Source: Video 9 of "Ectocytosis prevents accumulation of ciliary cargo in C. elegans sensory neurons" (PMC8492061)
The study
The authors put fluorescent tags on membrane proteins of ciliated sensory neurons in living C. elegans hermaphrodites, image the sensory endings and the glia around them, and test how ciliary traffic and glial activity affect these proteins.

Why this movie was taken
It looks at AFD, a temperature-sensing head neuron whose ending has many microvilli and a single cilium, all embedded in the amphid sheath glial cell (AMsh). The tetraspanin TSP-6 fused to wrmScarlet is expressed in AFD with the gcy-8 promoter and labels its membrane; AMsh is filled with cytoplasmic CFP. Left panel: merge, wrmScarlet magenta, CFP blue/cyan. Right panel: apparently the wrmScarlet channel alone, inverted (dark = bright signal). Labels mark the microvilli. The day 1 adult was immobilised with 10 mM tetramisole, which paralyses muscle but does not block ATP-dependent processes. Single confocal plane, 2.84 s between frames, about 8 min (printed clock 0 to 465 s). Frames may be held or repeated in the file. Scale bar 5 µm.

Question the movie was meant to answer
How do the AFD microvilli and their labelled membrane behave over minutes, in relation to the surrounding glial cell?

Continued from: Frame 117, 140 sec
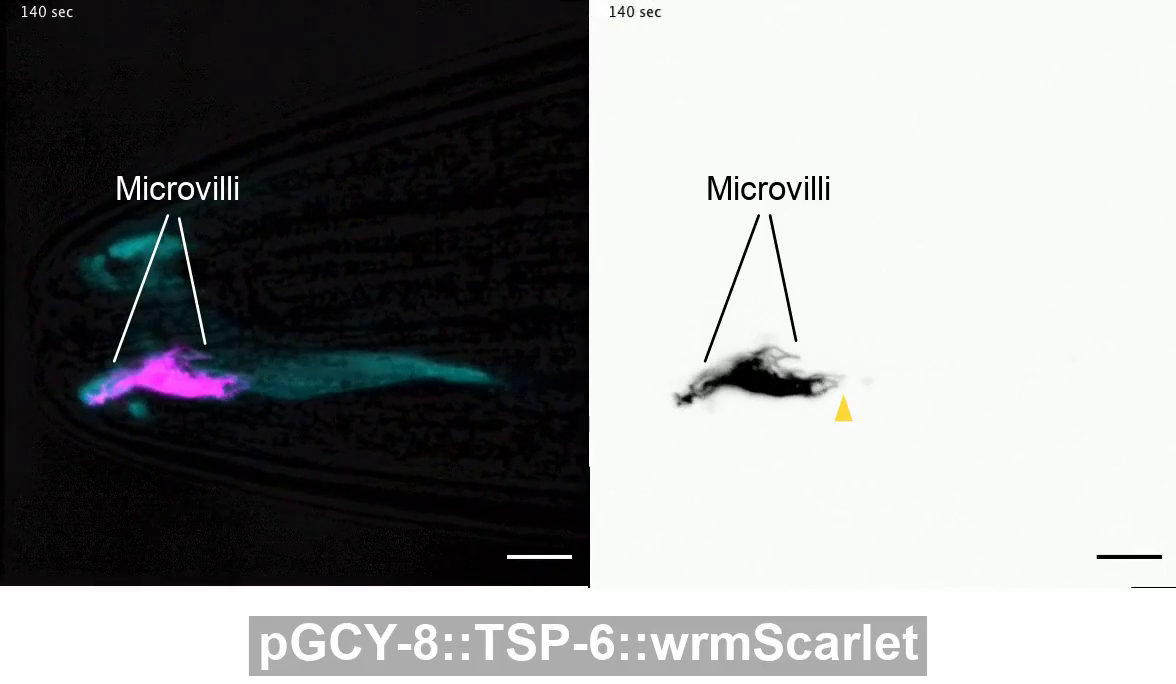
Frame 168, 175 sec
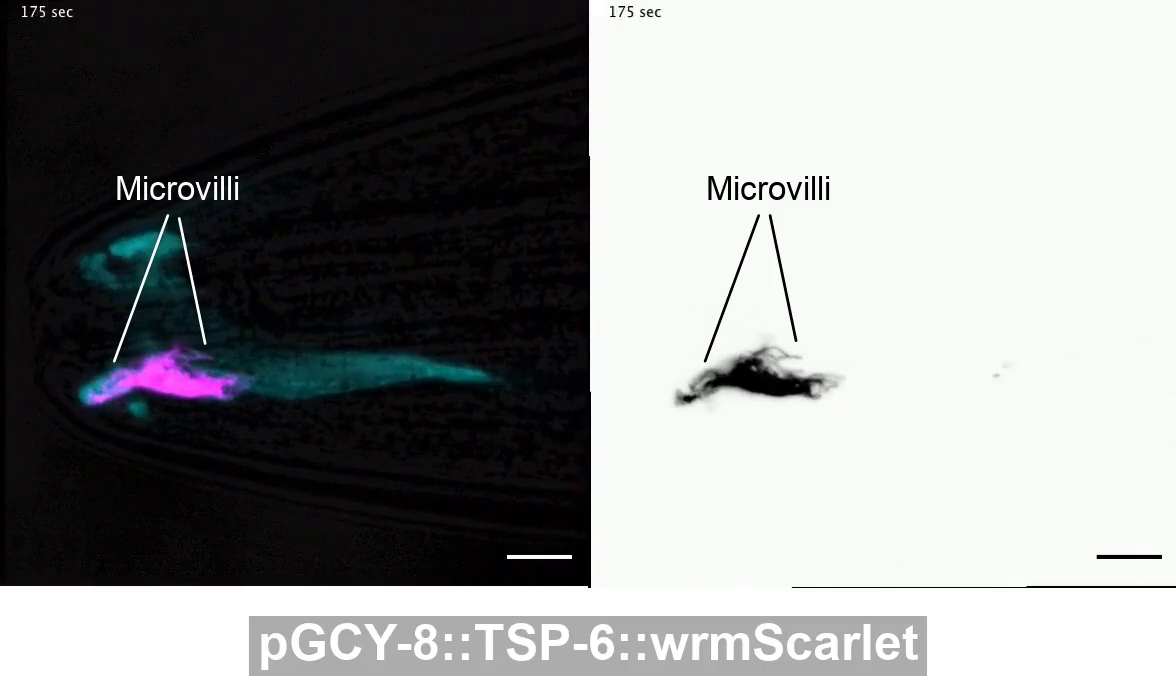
AFD's separated piece now travels rapidly toward the cell body, covering about 10 µm within the AMsh outline while the microvilli barely move. This rules out tissue movement or realignment, and a bent microvillus re-entering focus no longer fits. The TSP-6 speck first creeps at roughly 0.1-0.2 µm/s until 155 s, then speeds up to about 0.4-0.5 µm/s by 165-175 s.

A slow start followed by a sustained run would fit uptake by AMsh and then transport of the vesicle by microtubule motors, though neither is labelled. In other work, AFD fragments travel down the glial process faster, at about 1 µm/s (PMC8079151). The piece is not alone: at 170 s another speck appears about 8 µm farther back, where the CFP-filled process tapers. At 175 s two small spots lie about 1 µm apart; this could be the second speck running in from behind, or the piece splitting or stretching with a dim middle.

AFD's own dendrite also runs back along AMsh, so a vesicle inside it could look similar. The piece swings from one side of the glial process to the other as it runs, which suits a wide glial process better than a thin dendrite, but one plane cannot settle this.

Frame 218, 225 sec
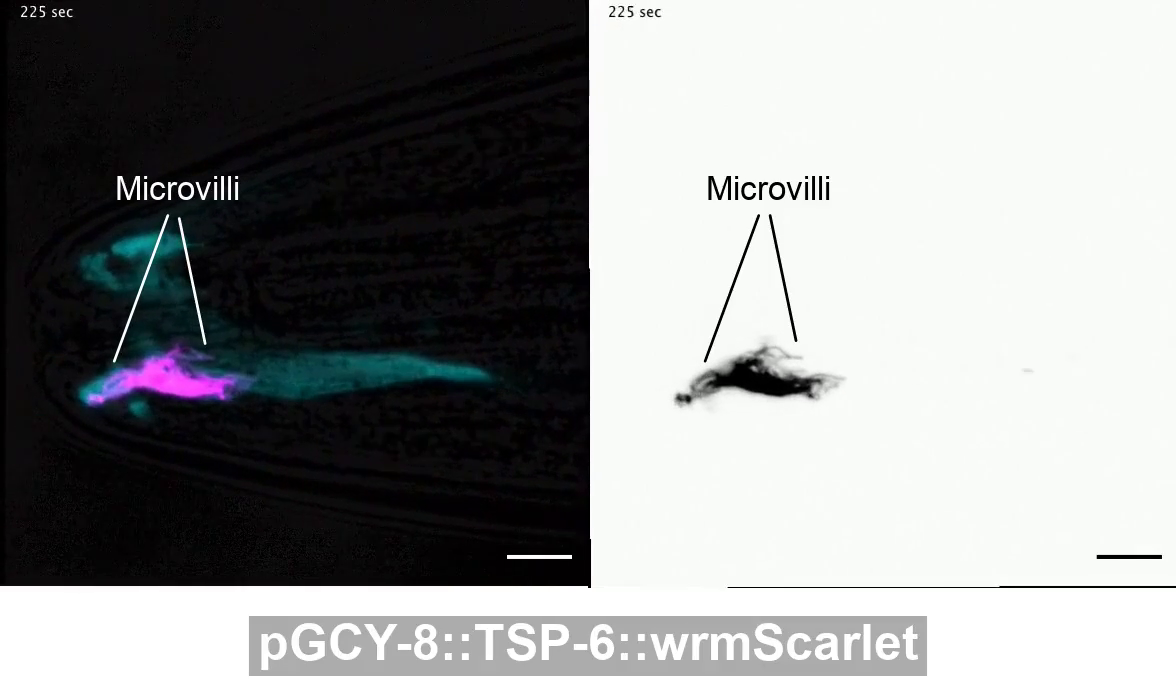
AFD's released piece probably continues along AMsh toward the cell body and leaves the imaged plane. By 185 s a single TSP-6 spot lies about 4 µm farther back, so the run holds at roughly 0.4 µm/s. It is then where the CFP-filled process tapers out of view, and at 190 s it is not seen. A very faint spot at 205 s, about 8 µm beyond, is where the same pace would put it, so loss of focus is the simplest explanation.

A speck now moves the other way. It appears at 220 s within the AMsh outline, and by 225 s, as a dash, it lies about 1.2 µm nearer the nose, while AFD's core holds still. It could be the second member of the earlier pair, a separate vesicle, or the first piece reversing. Movement in both directions is unexpected for simple one-way disposal, and would fit opposing motors in AMsh or traffic in AFD's dendrite.

AFD's core and rear microvilli change little, while its front tip becomes more knob-like and strands behind it separate around an open space. Losing so small a piece evidently does not collapse the ending.

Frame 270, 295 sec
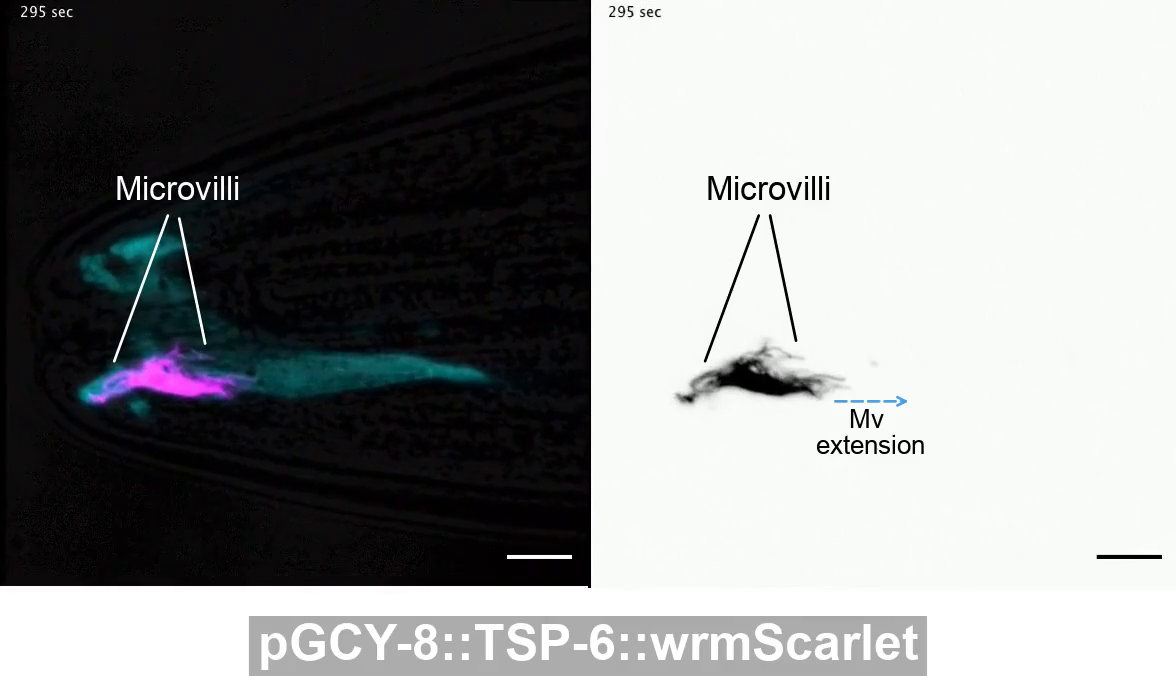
A speck of TSP-6 membrane now travels toward AFD, pauses beside its microvilli, then turns back. Faint at about 6-7 µm behind the ending at 240-245 s, it advances at roughly 0.5 µm/s and by 260 s rests about 2 µm behind the slender upper microvilli. A second faint speck just ahead of it at 250 s also seems to reach them. The resting speck holds until 280 s, then moves about 3 µm back toward the cell body by 295 s, at roughly 0.2 µm/s, within the AMsh outline near its edge.

This speck therefore was not seen to come from AFD's microvilli; it arrived from behind. Inbound movement, a pause and reversal fit a vesicle shuttled by opposing motors, either in AMsh or in AFD's dendrite, where inbound vesicles could deliver membrane. The dash seen at 225 s is gone by 235 s; it may be the same vesicle passing out of focus.

The rear microvilli separate into a looser fork, and by 290-295 s a faint lower strand pushes about 0.5 µm past its neighbour, the first sign of the growth the authors label. AFD's knob-like front tip narrows again, suggesting a reversible shape or focus change.

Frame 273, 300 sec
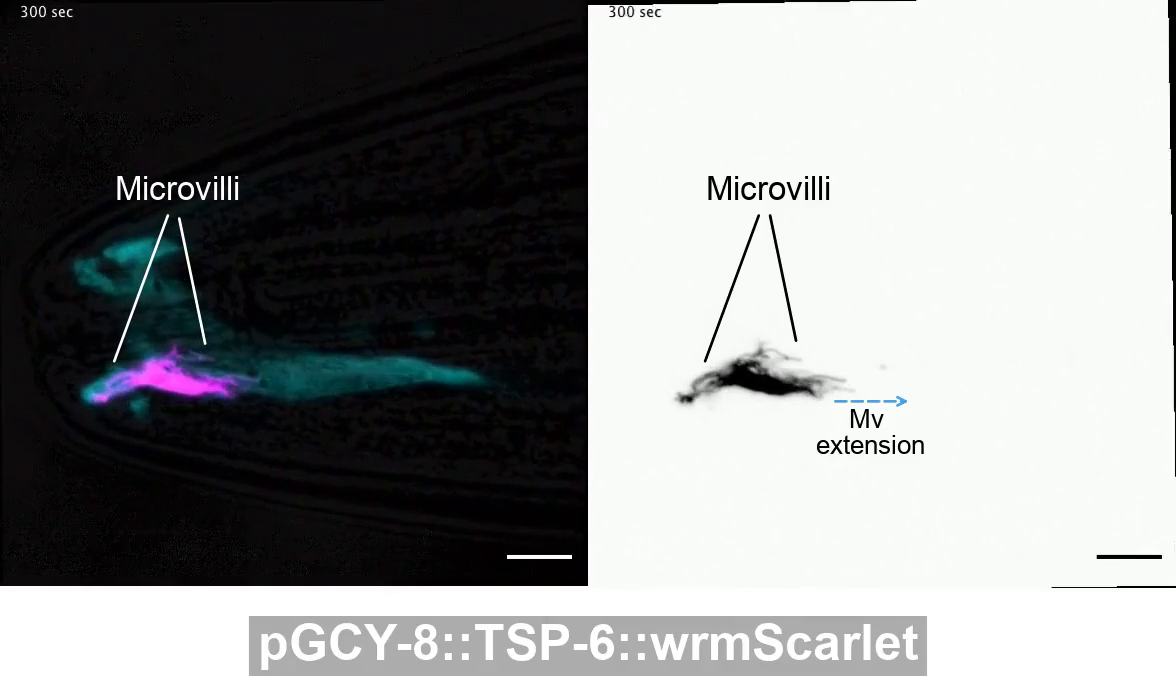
AFD continues to extend one rear microvillus, though the step is small. The faint lower strand of the rear fork reaches about 0.3 µm farther back in 5 s and looks more distinct, while its upper neighbour ends almost where it did. Actin assembly at the tip, or pulling by the surrounding AMsh, could lengthen a single microvillus this way. So could sliding or bending into the focal plane, and this frame is slightly rotated by alignment, so one step this small is only a hint.

The TSP-6 speck that had paused beside the upper microvilli moves roughly 0.7 µm farther toward the cell body, well separated from the strand tips. Its pace, near 0.15 µm/s, resembles the first piece's early creep rather than its later run. Because it had come in from the cell-body side, this is a vesicle turning round rather than evidence of a new release. Whether it lies in glia or in AFD's dendrite remains open.

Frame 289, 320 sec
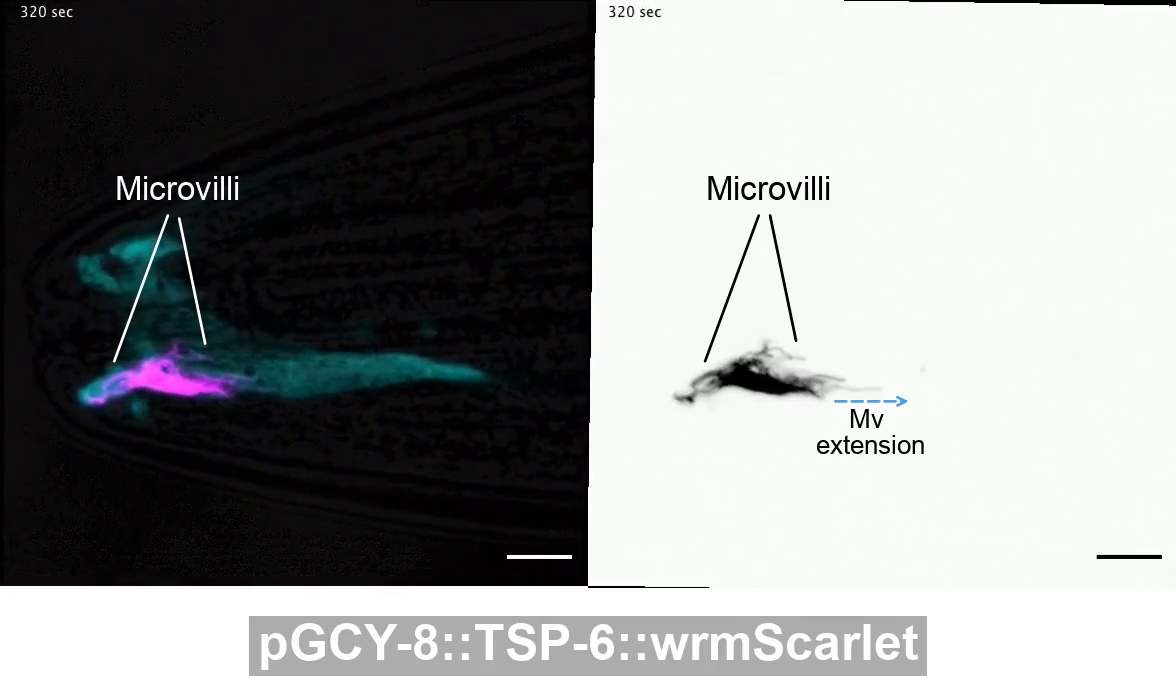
AFD now lengthens one rear microvillus, turning the hint at 300 s into clear growth. The lower strand of the rear fork gains about 2 µm, advancing at roughly 0.15 µm/s until 315 s and then pausing. Its upper neighbour ends where it did before, so head movement or realignment cannot explain the change. The steady, tip-first advance along a straight path favours extension over sideways bending into focus. This pace would fit actin assembly, as in filopodia of other cells, but AMsh pulling a thin membrane tube from the tip would look much the same. The strand stays faint, as expected for a single thin protrusion.

The second TSP-6 speck moves about 3 µm toward the cell body within the AMsh outline, dimming slightly. It keeps moving while the strand pauses, and the gap between them widens from about 2 to 3 µm, so a visible link is unlikely. No piece leaves the extended tip, which resembles the stage before the first release only loosely.

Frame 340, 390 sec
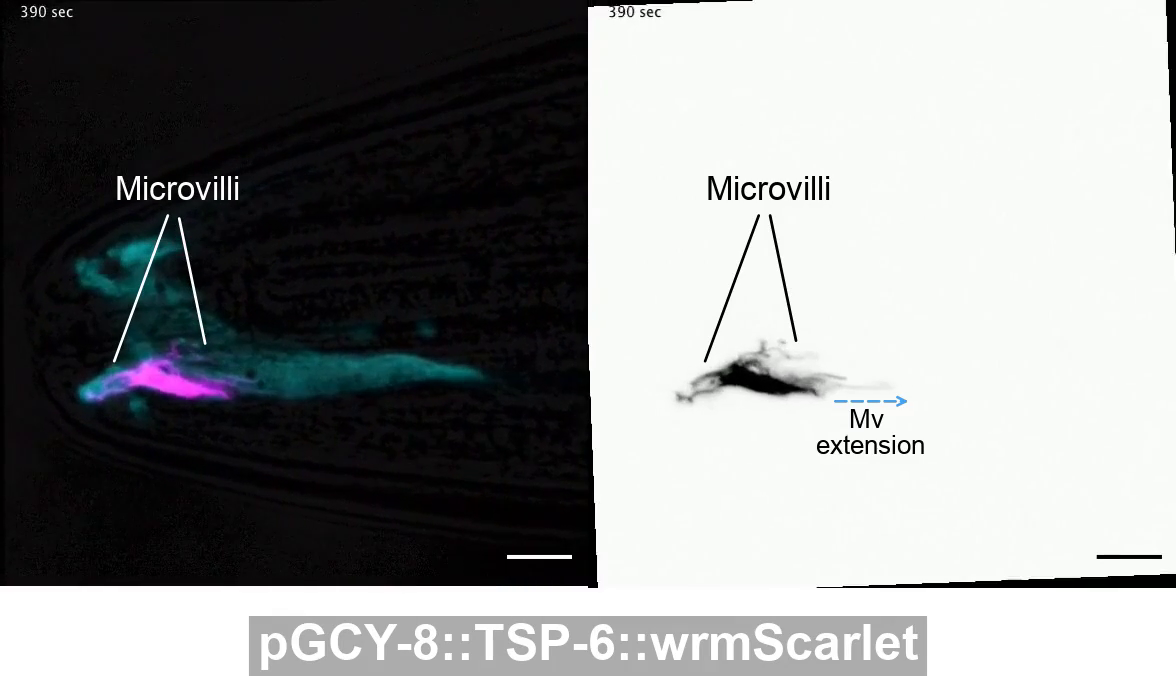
Membrane specks now run toward AFD and reach its microvilli, while its rear microvillus lengthens again. The outbound speck fades near 330-340 s. At 350 s a broader spot, perhaps the same vesicle turning round, heads for the nose at about 0.6 µm/s, reaches the tip of the slender upper microvillus by 370 s and stays there as a faint patch. A second, sharper speck follows from far back along AMsh: it covers about 15 µm toward the nose from 365 s at roughly 1 µm/s, and by 385 s stops just above the upper microvilli. Such fast, directed inbound runs fit motor-driven transport. They could deliver membrane in AFD's dendrite, or be glial vesicles returning; neither the motor nor the compartment is labelled. They are the opposite of release.

The lower rear strand pauses until about 340 s, gains roughly 1 µm by 355 s and creeps almost another by 380 s, very faintly. By 390 s its visible reach is about 1 µm shorter, with a thicker, raised end, so it may have bent or partly retracted; its neighbour's reach does not change. Stop-and-go actin assembly, or pulling by AMsh against membrane tension, would fit. AFD's front tip is paler at 390 s.

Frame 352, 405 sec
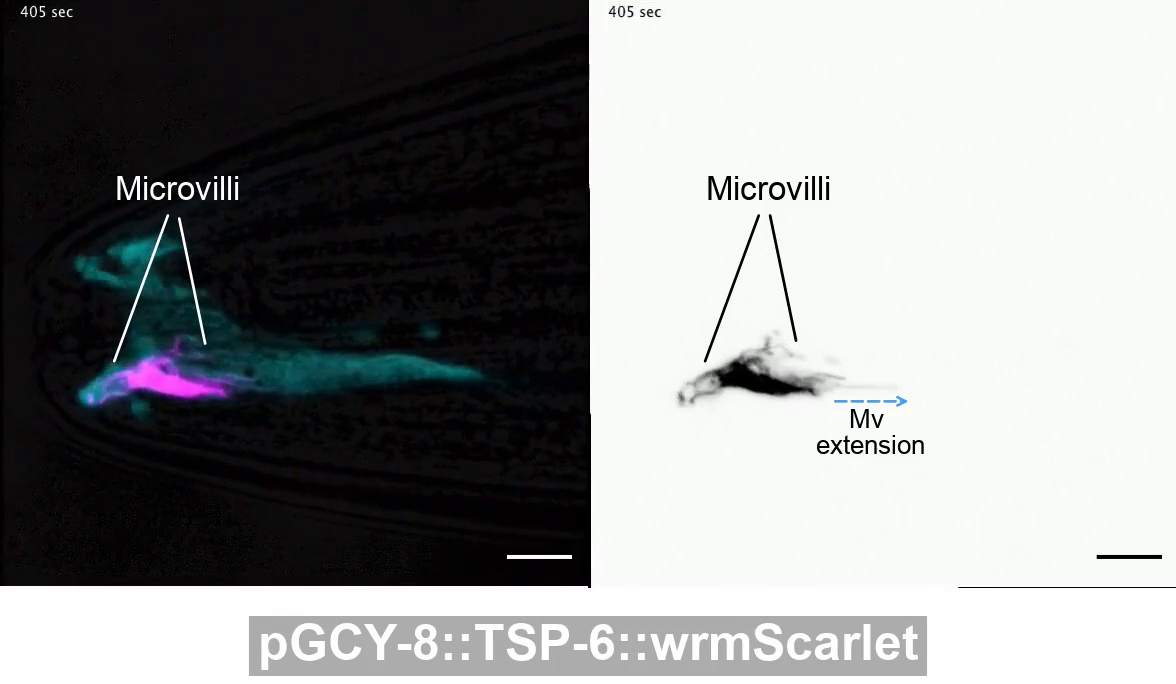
AFD's extended rear microvillus straightens and recovers the reach it had lost, so its tip looks flexible rather than cut. Its end moves back about 0.7 µm between 390 and 395 s, holds until 400 s, then appears slightly shorter at 405 s, when the alignment tilt also changes. The thicker, slightly raised end seen at 390 s is gone by 395 s, leaving an even, thin line, and no separate TSP-6 piece appears beyond it. That end was therefore probably a brief bend or focus effect rather than membrane gathering before release. A thin tube held straight for this long would fit an actin core, or tension between AFD and an attachment to AMsh; neither is labelled.

The sharper speck that arrived from behind stays parked just above the upper microvilli. The fainter patch at the upper microvillus separates from its tip and shifts about 1.4 µm toward the cell body by 400-405 s, so it is no longer simply part of that strand. Both could be vesicles tethered near the ending. AFD's front tip opens into a small ring from 395 s and keeps it, which could be microvilli spreading apart or a new level of the tip in focus.

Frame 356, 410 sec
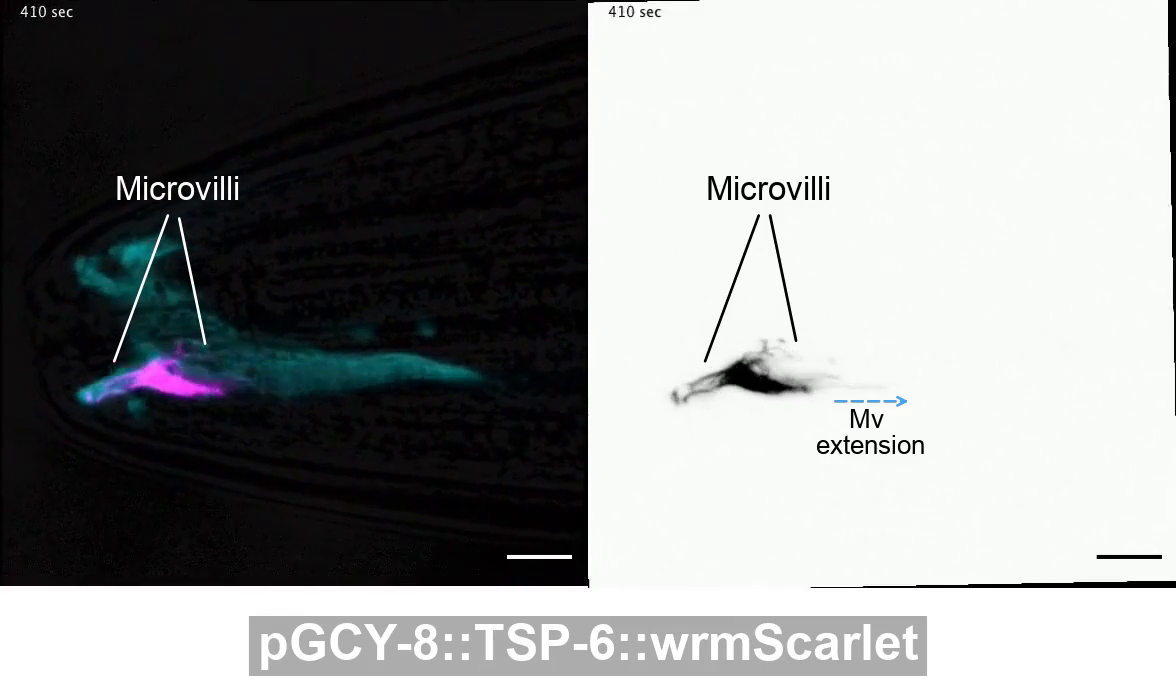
AFD keeps its extended rear microvillus, with no clear growth or retraction over these 5 s. The strand's tip lies slightly nearer the nose, but its upper neighbour and the dense core shift the same way by 0.6-0.8 µm, and the image is visibly rotated by alignment. The strand's length relative to the core is therefore nearly unchanged.

The strand and its upper neighbour both look paler, and the upper microvilli are less distinct. A slight tilt out of the focal plane explains this joint fading better than loss of TSP-6 from several microvilli at once. The strand still reads as a thin continuous line, and no piece appears beyond its tip in AMsh, so the extension has persisted without visible release. The speck parked above the upper microvilli and the patch behind them also stay in place.

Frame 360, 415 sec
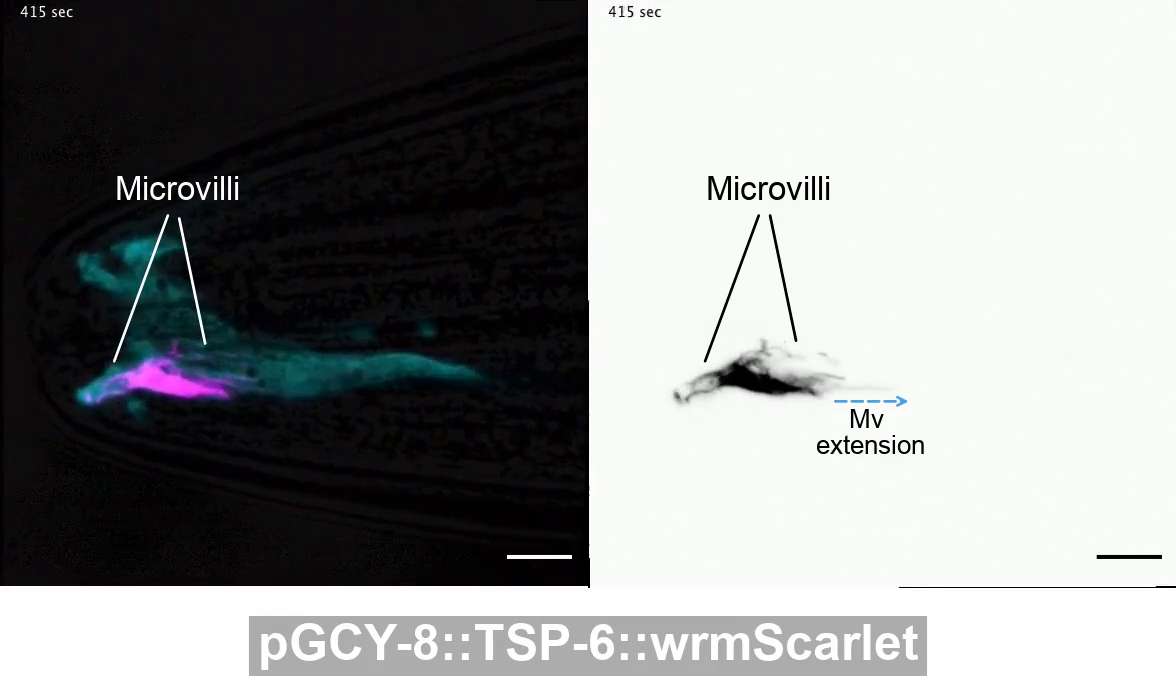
The speck that had parked above AFD's upper microvilli sets off toward the cell body. It had held its place since 385 s; now that site is nearly empty and a similarly sharp speck lies about 3 µm farther back, beside the faint patch behind the upper microvilli. If this is one vesicle, it moved at about 0.6 µm/s or more. The departure follows a noseward run and a pause of some 30 s, so it looks like a reversal, as the earlier vesicle made, rather than a fresh break from a microvillus. The label cannot say whether it exchanged membrane with AFD while it waited.

AFD keeps its extended rear microvillus at nearly the same reach, so the protrusion is still paused, and no piece appears beyond its tip. Its upper neighbour and the slender upper microvilli become sharp again within these 5 s, which supports the view that their fading at 410 s was a tilt out of focus, not loss of TSP-6. Actin support or a hold by AMsh could keep the strand extended, but neither is labelled.

